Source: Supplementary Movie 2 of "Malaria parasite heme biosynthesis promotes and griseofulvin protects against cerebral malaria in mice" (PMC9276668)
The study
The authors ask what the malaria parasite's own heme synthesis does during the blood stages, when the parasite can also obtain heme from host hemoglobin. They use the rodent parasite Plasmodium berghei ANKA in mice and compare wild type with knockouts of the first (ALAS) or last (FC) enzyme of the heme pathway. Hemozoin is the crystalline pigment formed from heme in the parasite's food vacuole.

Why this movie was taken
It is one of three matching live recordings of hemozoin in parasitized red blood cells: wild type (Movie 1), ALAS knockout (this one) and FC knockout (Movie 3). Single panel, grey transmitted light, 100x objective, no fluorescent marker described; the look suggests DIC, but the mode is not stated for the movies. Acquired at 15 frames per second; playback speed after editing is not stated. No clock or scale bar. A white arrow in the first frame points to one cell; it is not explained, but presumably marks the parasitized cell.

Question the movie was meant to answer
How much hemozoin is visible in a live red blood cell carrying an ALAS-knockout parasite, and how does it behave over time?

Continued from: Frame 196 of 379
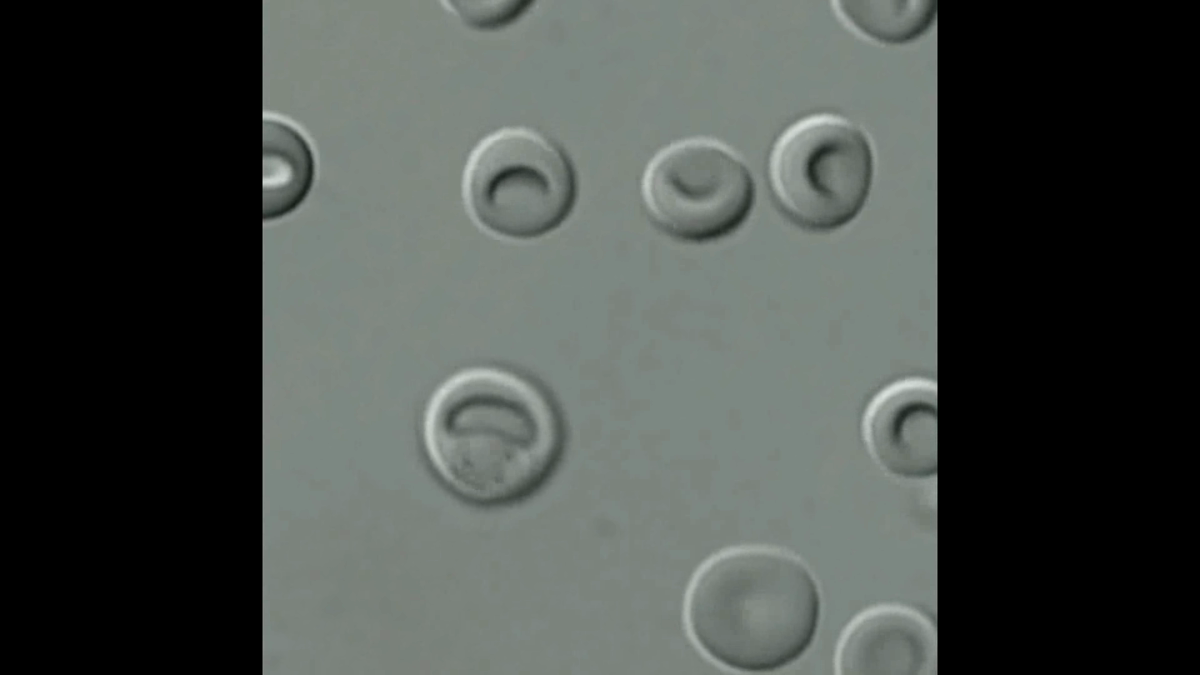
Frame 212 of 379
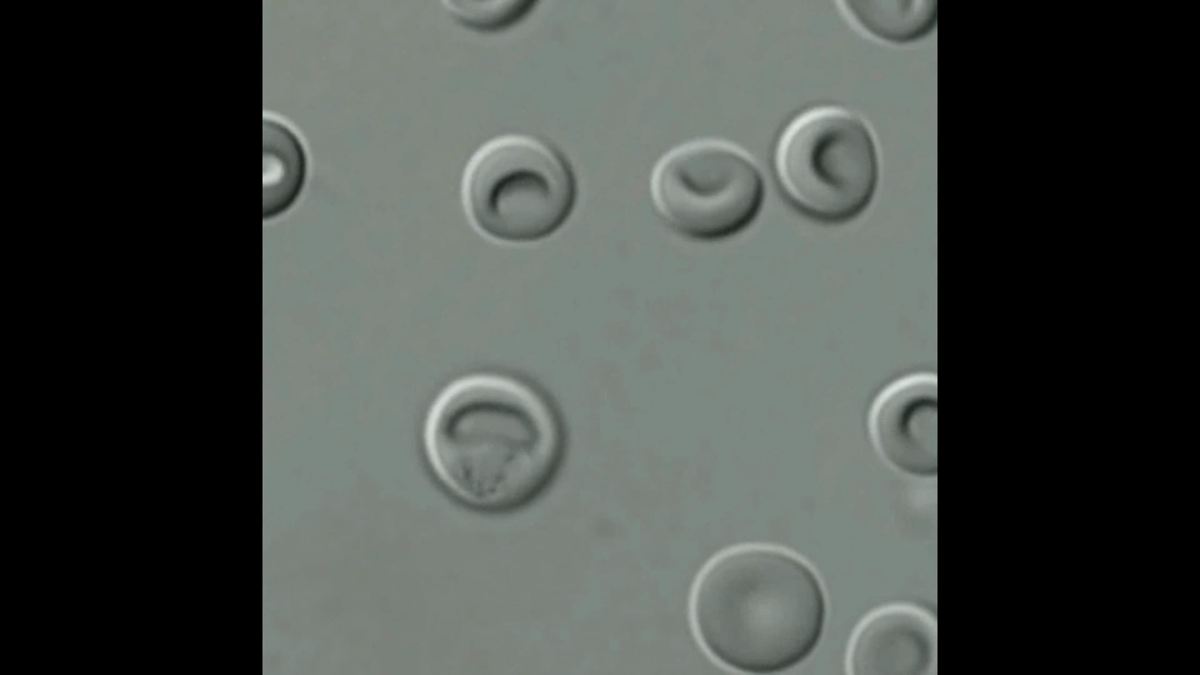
The ALAS-knockout parasite's hemozoin comes back into clear view as a set of fine, separate grains, strung along both flanks of the granular area and converging at its far edge. They sharpen progressively over about 0.6 seconds, so the weaker contrast at the end of the last interval was not pigment loss, and crystals could not have formed this fast.

Most grains sharpen together while the lower border of the curved zone weakens and the zone looks more domed. The rims of the uninfected cells show no shared step, so a slight tilt of the host is a likelier cause than a focus shift, with local crystal jiggling possibly added. Sharp grains do not always go with a weak border, since the first frame had both sharp, so the grains probably lie at several depths.

The grains neither merge nor cross the parasite, still fitting several small compartments. The middle uninfected cell of the row becomes more oval and its dimple deepens into a notch, consistent with passive tilting.

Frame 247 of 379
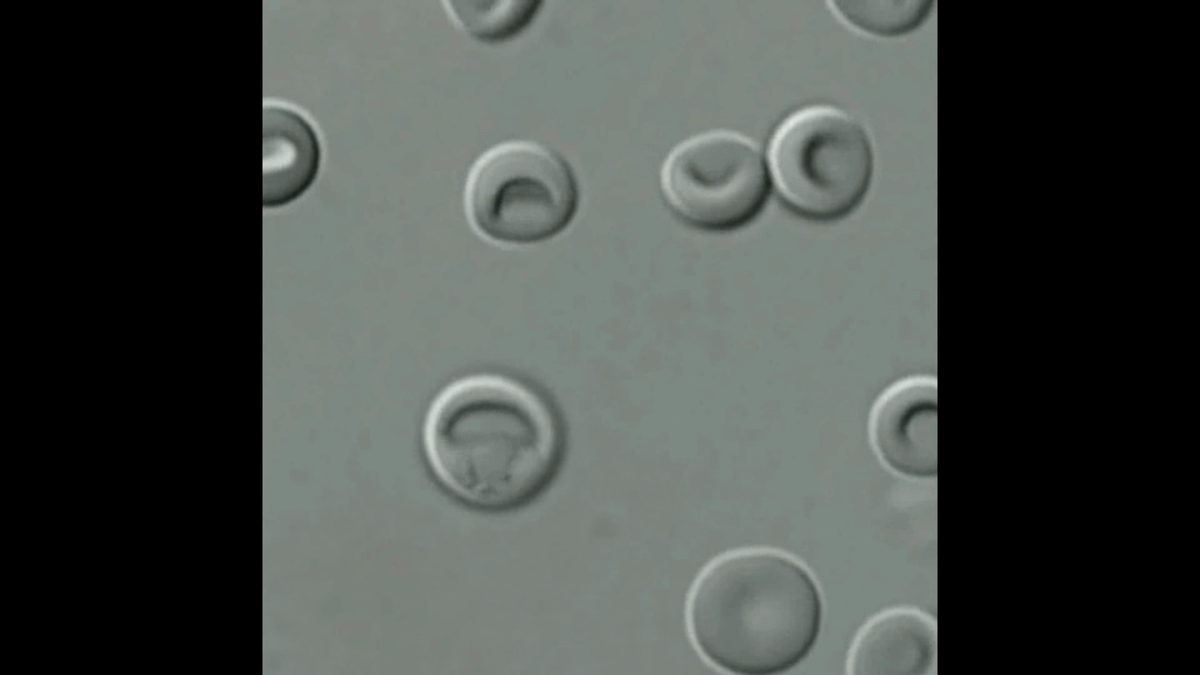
The ALAS-knockout parasite keeps its hemozoin in small separate grains, but their visible arrangement changes over about 1.4 seconds. The string of fine dots along one flank breaks up into a short cluster, while one or two specks remain on the opposite flank and a few grains persist at the far edge. A smoother patch lies between them. The host barely moves and its rim looks much the same, so local shifting of crystals within small vesicles probably contributes. The curved zone's lower border looks flatter, however, so a slight tilt cannot be excluded. Fewer visible grains again do not mean lost pigment, and none gathers into a central mass.

Among the uninfected cells, the middle and end members of the row close their gap and meet edge to edge about two-thirds of the way through, then stay together. Drift in the medium is enough to explain this; such brief contact does not show adhesion. The cell nearest the infected one shows a wider, more arched dimple, consistent with further tilting.

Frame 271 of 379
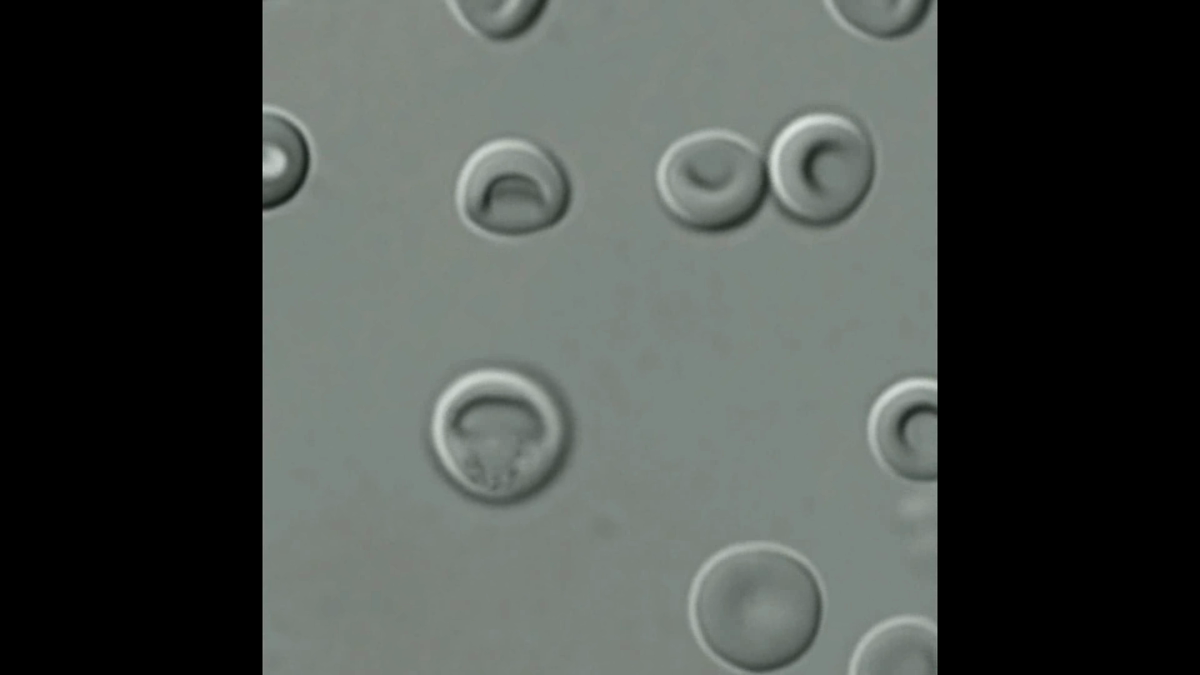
The ALAS-knockout parasite keeps its hemozoin in fine, separate grains, which now form a looser, more continuous band along one flank and around the far edge of the granular area, with only faint specks on the opposite flank. The far-edge grains become easier to separate from about the middle of this one-second interval. Crystals shifting within small vesicles could do this, but the host drifts slightly and the curved zone's lower border loses most of its contrast. Because the rims of the other red cells stay the same, a tilt of this host is more likely than a shared focus shift. No grain crosses the parasite or joins a larger mass.

The nearest uninfected cell flattens along one side as it tilts, and its arched dimple now resembles the infected cell's curved zone, with a similar dark upper edge and smooth interior. A dimple can therefore look like this without a parasite, which modestly favours a displaced host dimple but does not prove it. The two uninfected cells that met earlier stay in contact while one shifts slightly along the other, which passive drift can explain.

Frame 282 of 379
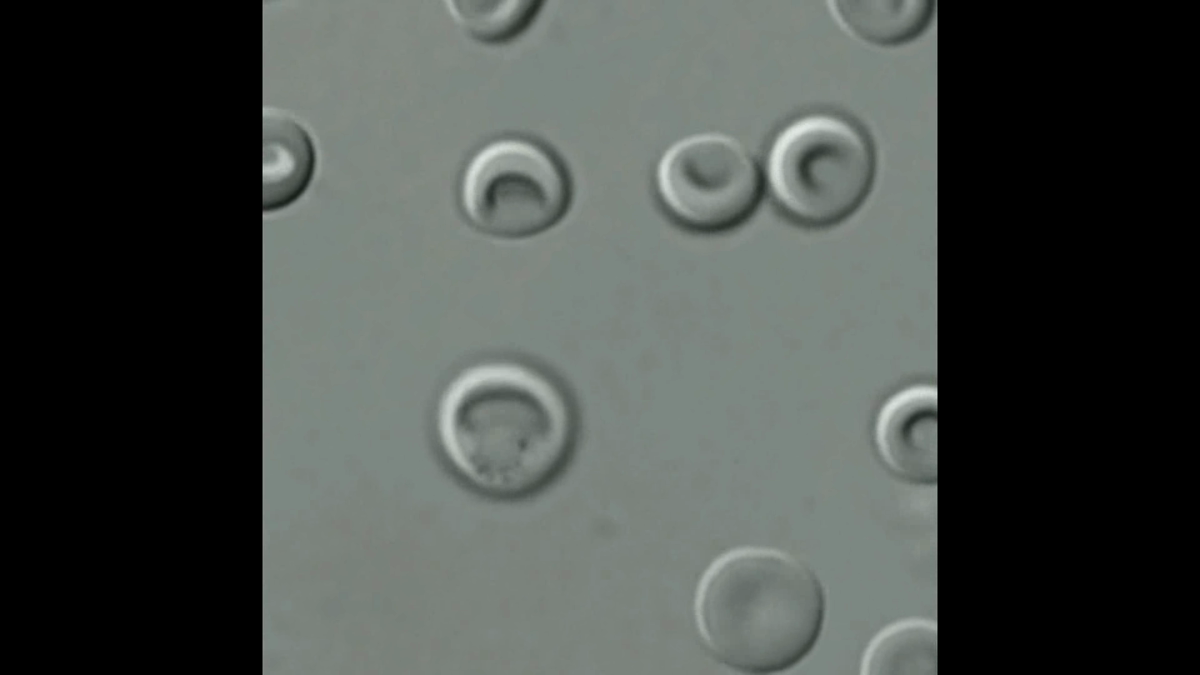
The ALAS-knockout parasite shows a dark hemozoin grain on the flank opposite the earlier band, just below one end of the curved zone. It emerges within about 0.1 seconds and darkens further, while the earlier band thins and the far-edge grains form a crisp row. The curved zone's lower border fades away almost completely over the same few frames. All of this precedes the thickening of most red cells' rims, infected and uninfected, which comes in a single step near the end of this roughly 0.4-second interval. That late step is a shared focus shift, but it cannot have caused the grain's appearance. A crystal moving or turning inside its own vesicle, or a further tilt of the host, explains it better, and no new crystal could form this fast.

The nearest uninfected cell's dimple also loses definition on its lower side when the focus shifts, again resembling the curved zone and modestly favouring a displaced host dimple.

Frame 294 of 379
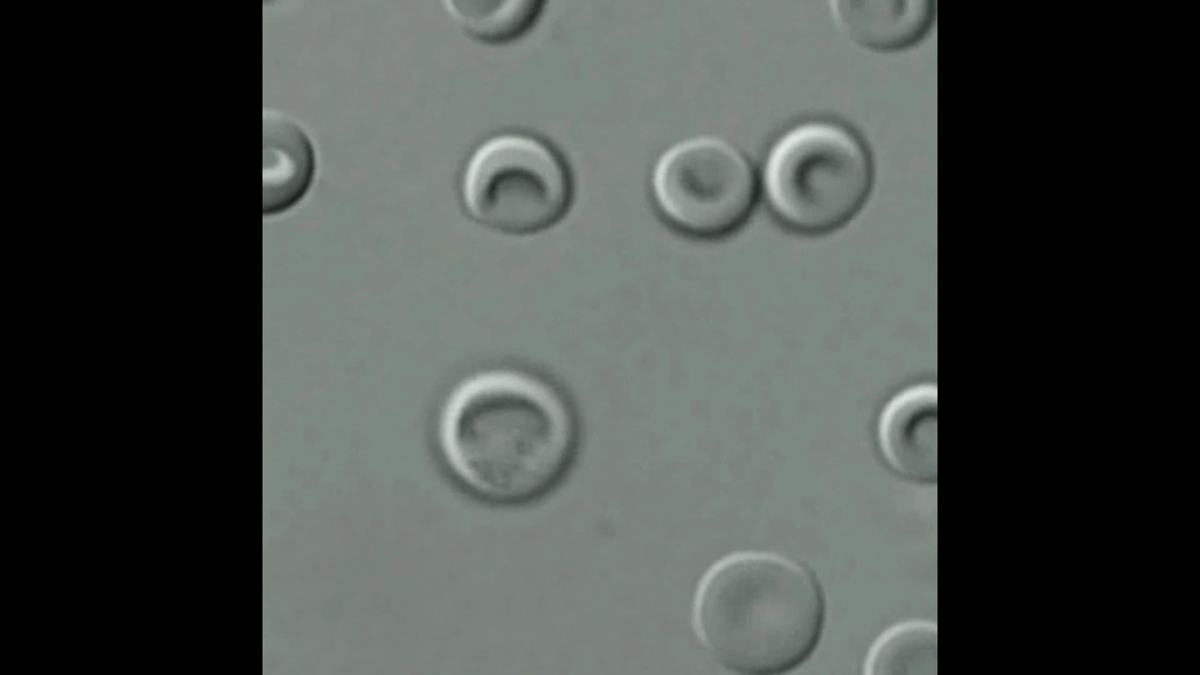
The ALAS-knockout parasite's hemozoin grains lose definition again over about 0.5 seconds, but not all together. On one flank, a single dark speck dominates early and has largely faded by the end, while the far-edge grains soften more gradually into a loose cluster. The rims of most red cells, infected and uninfected, stay steady and thick while the speck fades, and the curved zone's lower border does not return. Neither a reversed focus shift nor an obvious tilt accompanies the fading, so a small crystal turning or bobbing within its own vesicle is the likeliest cause, although a slight host tilt remains possible.

This brief fading does not mean pigment loss, and no grain crosses the parasite or joins a central mass.

The middle uninfected cell becomes rounder and its dimple more central, consistent with passive tilting toward a face-on view, while it stays against its neighbour as the two drift.

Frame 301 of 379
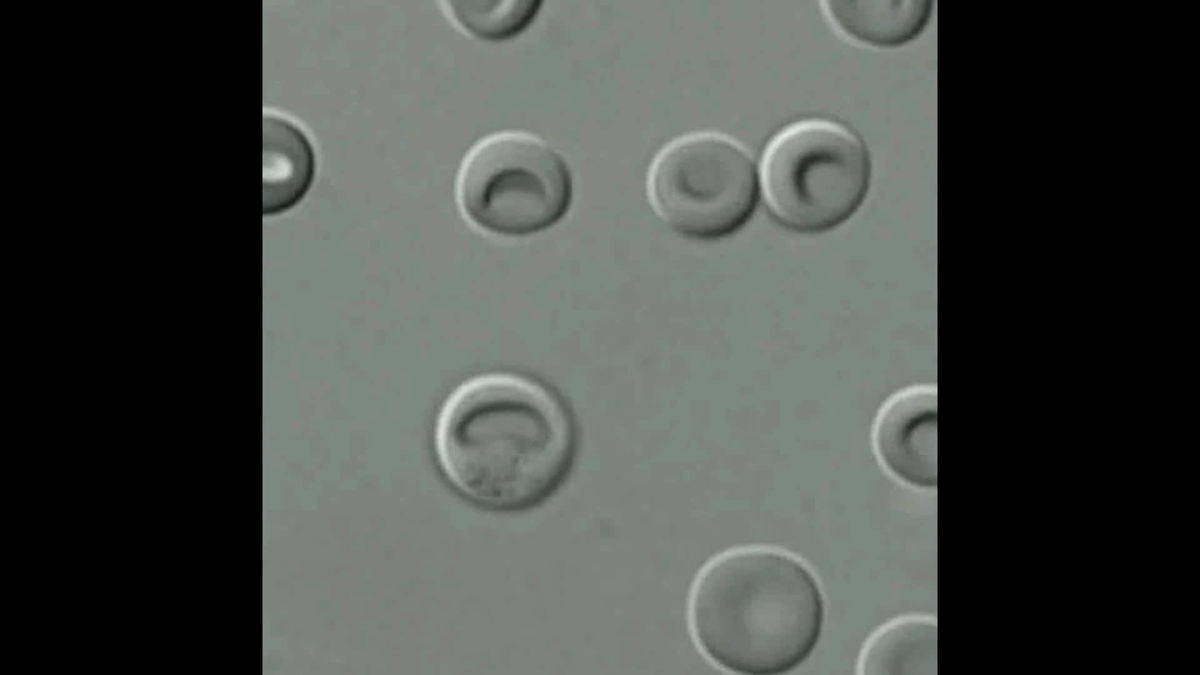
The ALAS-knockout parasite's hemozoin reappears as a cluster of fine, distinct grains on one flank and at the far edge of the granular area, while only a small speck is clear on the opposite flank. Most of this happens in the second half of this roughly 0.3-second interval, as the rims of infected and uninfected cells change together, so a shared focus shift is the main cause. No pigment could form or dissolve this quickly.

The curved zone's lower border partly returns in step, restoring a faint bean outline. Different grains come into focus at each plane, so they probably sit at several depths. That fits pigment spread among small compartments through the parasite's volume, and means one focal plane undercounts it. Any crystal jiggling cannot be separated from the focus change here.

The two touching uninfected cells stay together.

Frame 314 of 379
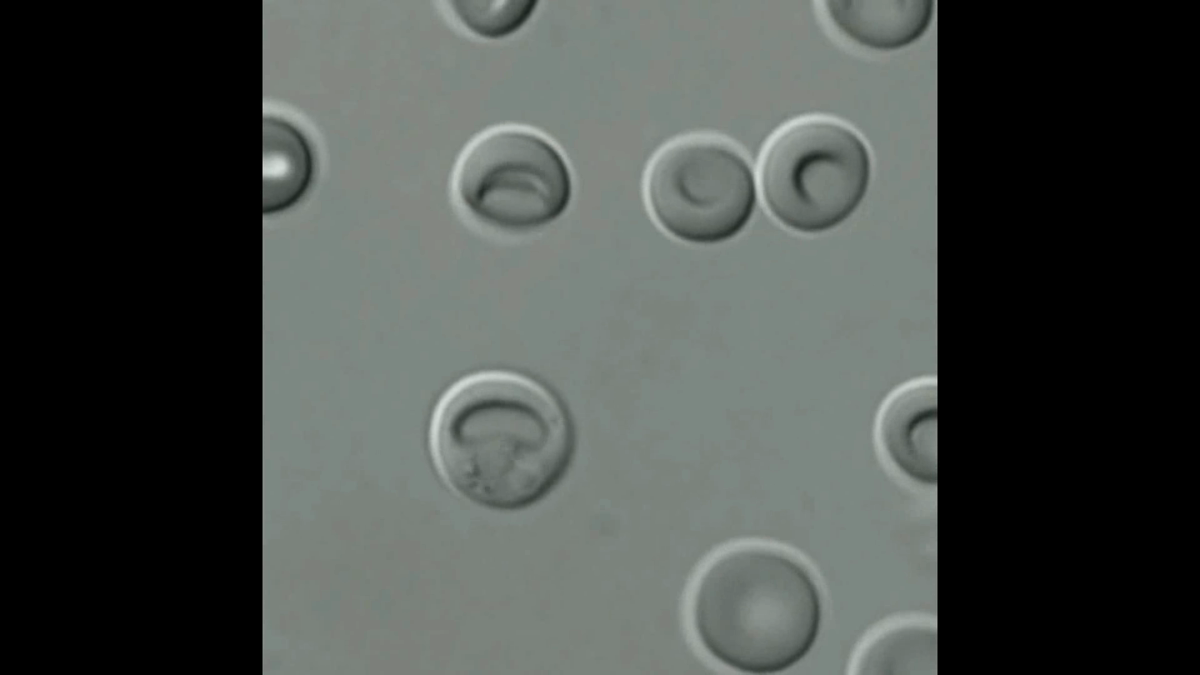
The ALAS-knockout parasite's hemozoin comes into view as a tighter group of small, crisp grains on one flank of the granular area, while the middle looks smoother and the far-edge grains thin out over about 0.5 seconds. Broader halos around most red cells point to another shared focus change, so different grains have probably come into focus, although local jiggling may add to the rearrangement. The pigment still does not gather into a central mass.

A faint speck also shows beyond one end of the curved zone, near the host's rim. It appears in the first third, fades from view about midway and is back at the end. It may be a grain in a thin part of the parasite, or a host remnant; its identity is uncertain.

The nearest uninfected cell's dimple gains a second, nested arc, probably the edge of the dimple on its opposite face, revealed by tilt and focus. The infected cell's curved zone shows no such pair, so its resemblance to a dimple remains only suggestive.

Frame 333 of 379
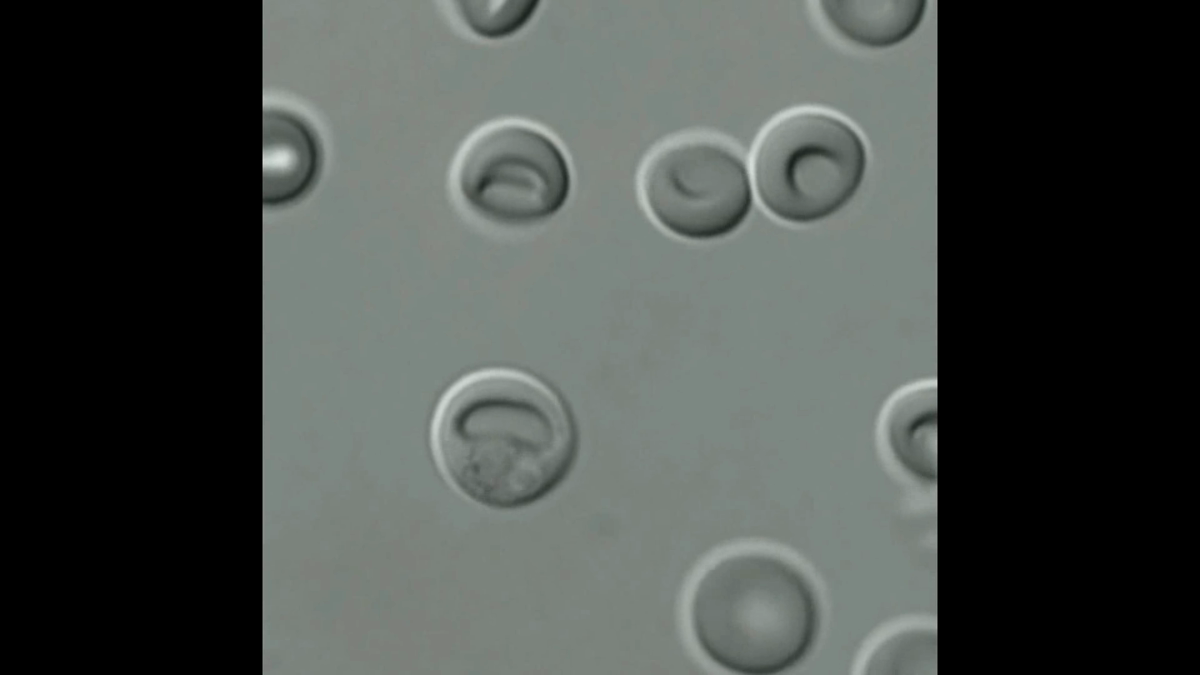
The ALAS-knockout parasite's hemozoin stays as a tight, crisp group on one flank for the first half of this roughly 0.8-second interval, then softens into finer grains on the same flank, with faint texture across the rest of the granular area. A rounded, paler patch becomes clear on the opposite flank, probably another part of the parasite's surface or interior coming into view. The curved zone's lower border regains a little contrast gradually, and the rims of the other red cells show no sudden shared change, so a slight tilt of the host probably contributes, with local crystal movement possible. The change is too quick to be pigment loss, and no grain joins a central mass.

The faint speck beyond the end of the curved zone stays visible for much of the interval but is gone by the end, so it was not a lasting view, and its identity remains open.

The middle uninfected cell flattens into an oval, mostly in the last frames, and its dimple narrows, consistent with passive tilting. Its partner slides along it without separating, which passive drift can explain. The nearest cell keeps its nested arcs, which could be two dimple edges.

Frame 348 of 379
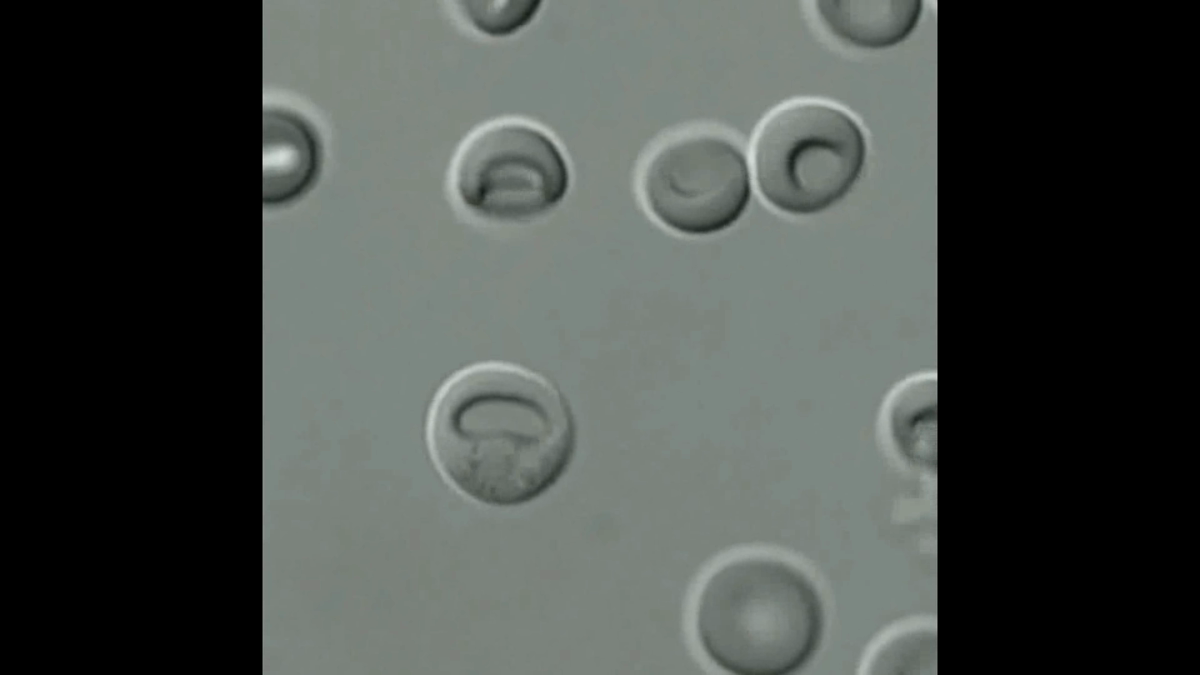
The ALAS-knockout parasite's hemozoin spreads back into a scatter of fine, soft grains over about 0.6 seconds. The grains start mostly on one flank, thin out partway through so that a smooth patch dominates the middle of the granular area, and by the end lie on both flanks and along the far edge. The curved zone keeps its place and shape, flattening only slightly, with its outline weakest at one end, so a large focus shift is unlikely. Small crystals turning or bobbing within separate vesicles probably contribute, though slight host tilt could also bring other grains into view. New pigment could not form this fast, and still no grain crosses the parasite or joins a central mass.

The two touching uninfected cells drift together without separating. The middle one's dimple becomes a fainter, shallower arc, and the nearest cell's nested arches become squarer, both consistent with passive tilting. The infected host's curved zone changes less, so its identity stays unresolved.

